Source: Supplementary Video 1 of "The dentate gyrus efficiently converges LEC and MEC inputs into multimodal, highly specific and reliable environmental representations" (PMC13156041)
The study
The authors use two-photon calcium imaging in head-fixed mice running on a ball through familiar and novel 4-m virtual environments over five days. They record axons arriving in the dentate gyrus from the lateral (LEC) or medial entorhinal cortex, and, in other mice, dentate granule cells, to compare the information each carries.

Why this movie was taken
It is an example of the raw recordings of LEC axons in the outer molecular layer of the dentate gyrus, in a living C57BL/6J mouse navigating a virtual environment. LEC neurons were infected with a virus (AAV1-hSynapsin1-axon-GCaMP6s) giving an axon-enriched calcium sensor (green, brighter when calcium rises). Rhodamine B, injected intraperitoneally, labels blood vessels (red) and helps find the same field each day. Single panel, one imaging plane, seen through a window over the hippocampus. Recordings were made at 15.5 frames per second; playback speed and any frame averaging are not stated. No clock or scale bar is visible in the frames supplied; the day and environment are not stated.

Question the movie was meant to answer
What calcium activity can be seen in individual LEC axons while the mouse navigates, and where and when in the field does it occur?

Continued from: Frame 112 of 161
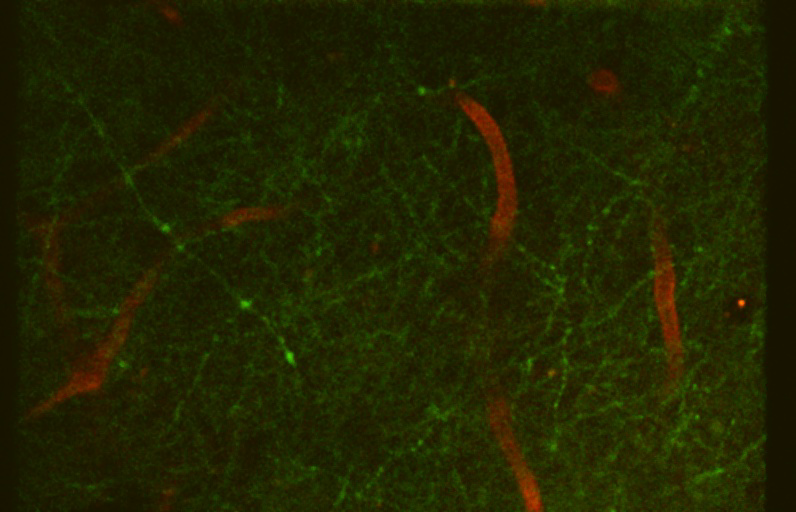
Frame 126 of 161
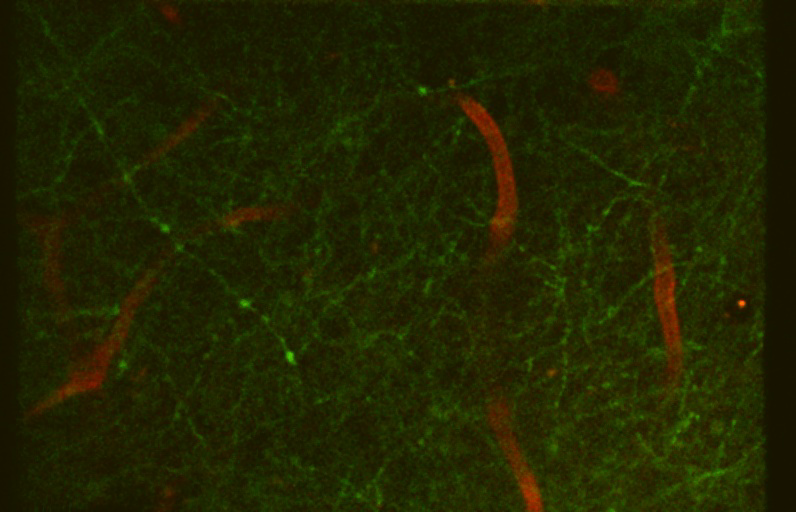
LEC axons at the top and foot of the far capillary probably change their activity again. The straight fibre reaching the top of that capillary fades early, then strengthens late along its length beyond its earlier level, which fits renewed spiking. The arched process beside it brightens, dips midway and sharpens again late, still joined to the upper part of the puncta chain. Similar ups and downs in the two would fit shared drive or a shared axon, but a shift in the plane could also move them together. Below the capillary, a cluster of varicosities brightens within the first few frames and persists, and a short process leading away from it becomes steadily clearer.

Other axons decline as calcium is probably cleared: the beaded fibre beside the lower central vessel goes first, then the fibre from the curved vessel's lower end and the lower puncta chain dim more gradually. The short fibre and spot beside the near capillary stay bright.

The bouton at the curved vessel's upper end halves within a few frames and then climbs to its highest level so far, with the fibre just beyond it gaining too. But fine fibres also emerge near the oblique capillary, and the main axon's shaft lengthens toward the field corner while its large boutons hold steady. A process again overlies the curved vessel's lower end, as one did in the opening frames, so a slight axial shift probably contributes.

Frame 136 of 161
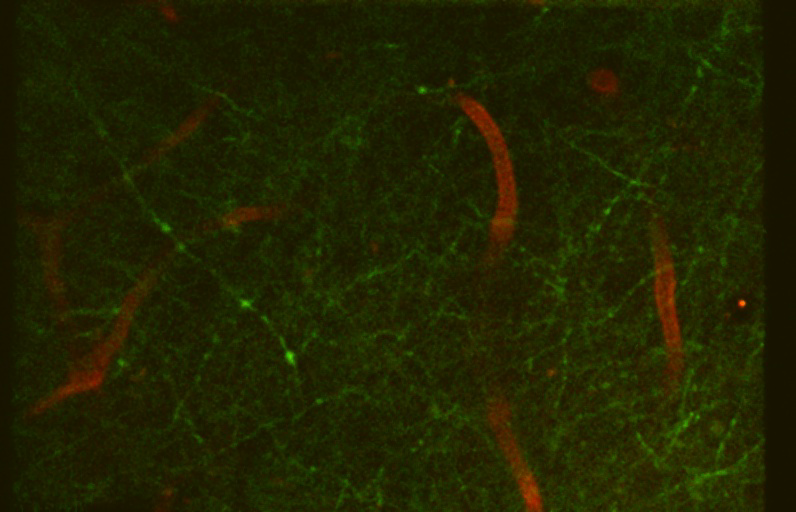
Calcium probably rises further in LEC axons below the far capillary. A process there strengthens until, together with the bright varicosities beside it, it outlines a V; this V lies at the foot of the capillary, away from the V-shaped process that was bright much earlier, so it is probably a different axon. One arm already held bright varicosities and changes little, while the shorter arm gains about a third and a neighbouring fibre sharpens too. Spiking with GCaMP6s accumulating signal over repeated bursts would fit this. Toward the field edge a beaded fibre also becomes clearer. About midway, a long beaded fibre emerges between the main axon's end and the lower central vessel, and a short fibre brightens at the oblique capillary's upper end.

Meanwhile, the puncta chain between the central vessels and the far capillary loses definition, yet the varicosities of the arched process stay bright after a brief peak. If the two share an axon, unequal calcium clearance or a focus change must explain the difference; separate axons would be simpler.

The main axon's shaft toward the field corner fades, along with a fibre crossing it, while its large boutons barely change. A slight tilt or axial shift therefore still competes with firing.

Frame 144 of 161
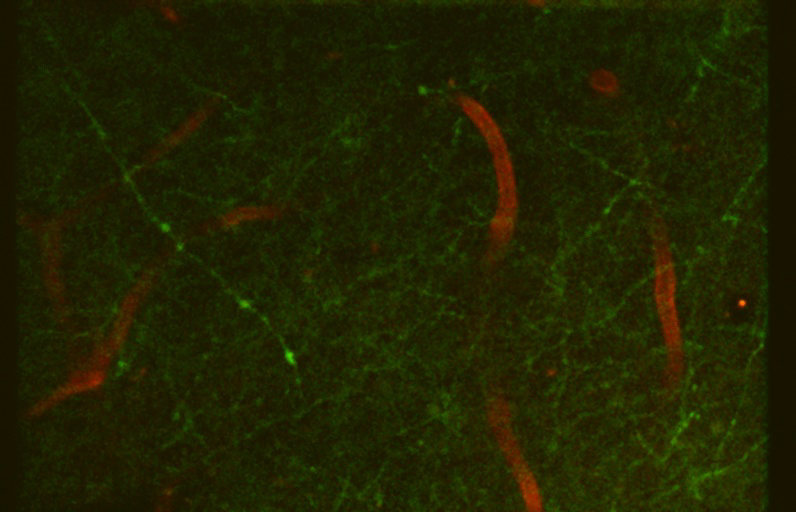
LEC axons probably begin to fall quiet beside the near capillary and below the far one, with few gains elsewhere. The short horizontal fibre at the near capillary, bright for about thirty frames, loses about half its brightness, while the spot next to it stays bright, so the two may not share an axon, or the larger terminal may clear its calcium later. The shorter arm of the V-shaped process dims by about a third early and then holds, while the varicosities beside it barely change. The straight fibre and the arched process at the top of the far capillary dim only slightly.

A short fibre with bright puncta near the field edge beyond the far capillary roughly doubles, probably from new spiking. The long beaded fibre below it, already bright at the start, becomes easier to follow toward the edge, but the blank margin there narrows, so movement has simply brought more of it into view. A small tuft beside the lower central vessel also brightens. The bouton at the curved vessel's end loses about a quarter.

The main axon's shaft reappears toward the field corner while its large boutons hold steady, a recurring pattern that suits tissue movement better than a burst of firing.

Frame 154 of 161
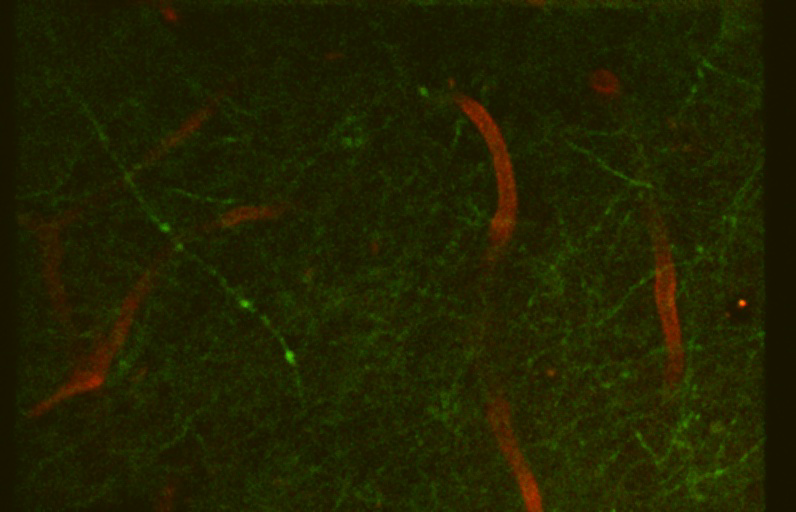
LEC axons at both sides of the field probably quieten while one below the far capillary rises. The bouton-like spot beside the near capillary, bright for some fifty frames, loses nearly half its brightness, following the short fibre next to it, as expected once firing stops and calcium is cleared. At the top of the far capillary the arched process and its varicosities fall by about half, while the straight fibre reaching the same point gains slightly. Their different courses suggest that they belong to different axons.

Below that capillary, the V's shorter arm recovers fully and reaches its brightest yet, which fits renewed spiking. The varicosity cluster forming its other arm loses about a fifth, and the long beaded fibre near the field edge fades much further, as does the beaded fibre between the main axon's end and the lower central vessel. A short fibre between the main axon and the near capillary stands out only at the end, too late to show whether it persists.

The main axon's shaft thins toward the field corner while its large boutons stay bright, and the margin near the far capillary widens. Slight tissue movement could therefore explain some of these gains and losses.

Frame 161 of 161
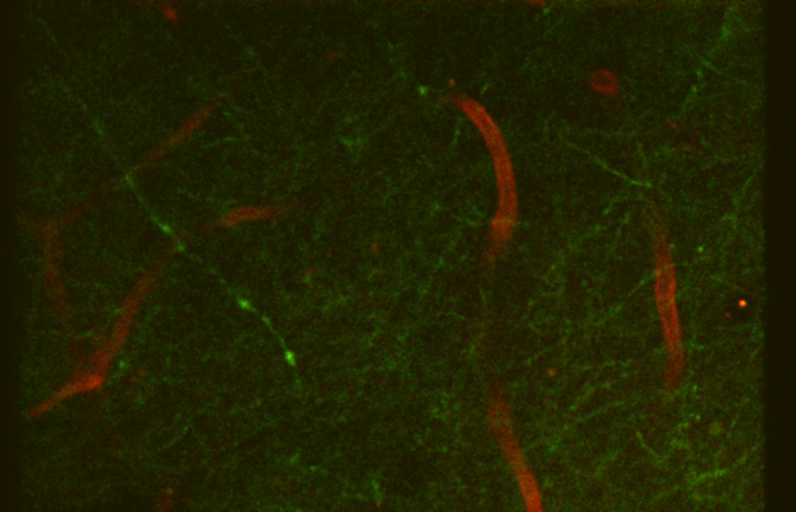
LEC axons that were active at the last note probably quieten as the recording ends. The V's shorter arm and the varicosity cluster beside it each lose about a third of their brightness, as expected if spiking slowed and calcium was cleared. The straight fibre at the top of the far capillary dims only a little, in the last frames. The short fibre beside the near capillary fades to a trace, so its appearance was brief. Meanwhile, oblique fibres between the lower central vessel and the far capillary become easier to follow, perhaps because other axons are firing there.

The lower central vessel now shows slightly more of its length, and the main axon's shaft thins while its two farthest boutons stay prominent, so a small axial shift probably contributes to both losses and gains. Over the movie, the staggered local changes, many with a quick rise and a slow fall, favour separate LEC axons firing at different times. The main axon never gave a clear rise and decay: its two farthest boutons varied by less than a tenth. Without the mouse's position, none of these changes can be tied to place or behaviour.

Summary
Layer II neurons of the lateral entorhinal cortex send axons into the outer molecular layer of the dentate gyrus, where en passant boutons excite granule cell dendrites. Spikes admit calcium, GCaMP6s brightens, and the signal fades as calcium is cleared. Times are frame numbers because playback speed is unknown. Each frame is apparently a running average of about seven, which blurs onsets.

At frame 1 most axons were dim and one beaded axon stood out. By frame 9 a bouton beside the far capillary had brightened about fivefold; it dipped by a third at 28, rose again by 38 and was back near its starting level by about 88. A branching fibre peaked at 15. A forked process near the far capillary peaked at 23, was half gone by about 49 and settled by about 60. Many fibres rose together between about 60 and 75. A long fibre through the bouton at the curved vessel's end peaked at 78 and was faint by 105. A puncta chain beside the far capillary filled by 96 and faded gradually from about 118. A second group rose between about 97 and 125, including a spot and short fibre at the near capillary. Many fibres were dim again at 161. The beaded axon's two farthest boutons stayed bright throughout, while slight tissue movement probably added to some changes.

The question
The movie answers this partly. It shows local, staggered rises and falls, probably calcium signals in separate LEC axons, across much of the field. The clearest example is the bouton beside the far capillary: two rises and then a long decay, while the vessel next to it keeps its brightness. Many fibres rise within ten frames and take about twenty to thirty-five to halve. That asymmetry is expected of a calcium sensor, not of a focus drift. The main beaded axon shows no clear transient, so its brightness cannot be read as activity. Small axial shifts can make boutons brighter or dimmer in running mice (PMC7318612), so abrupt drops, such as those of the bouton at the curved vessel's end (frames 63–66 and 92–96), may be movement. Without mouse position or a clock, "when" means only frame order.

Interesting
1. The beaded axon's two farthest boutons vary by less than a tenth while its shaft comes and goes (frames 1–161). They could hold much sensor, keep high resting calcium or fire persistently. Heavy expression seems likeliest, with moderate confidence. A calcium-insensitive red protein in the same axons, plus silencing of LEC, would separate these.

2. Peaks cluster. Of 333 local spots with large changes, 62 peaked in frames 71–80 and 45 in 111–120, against 12 to 36 in the other ten-frame spans. Running, a landmark or arousal could drive many LEC axons together, or tissue movement could reveal several at once. The slow decays favour activity, with low to moderate confidence. Running speed, track position and vessel-based estimates of axial shift would test it.

3. At the top of the far capillary, a straight fibre and an arched beaded process are both bright at 112 and 126, but by 154 the arch has halved while the straight fibre has not. They may be separate axons with partly shared drive. Confidence is low. Single-axon tracing and activity aligned to position over many laps would test it.

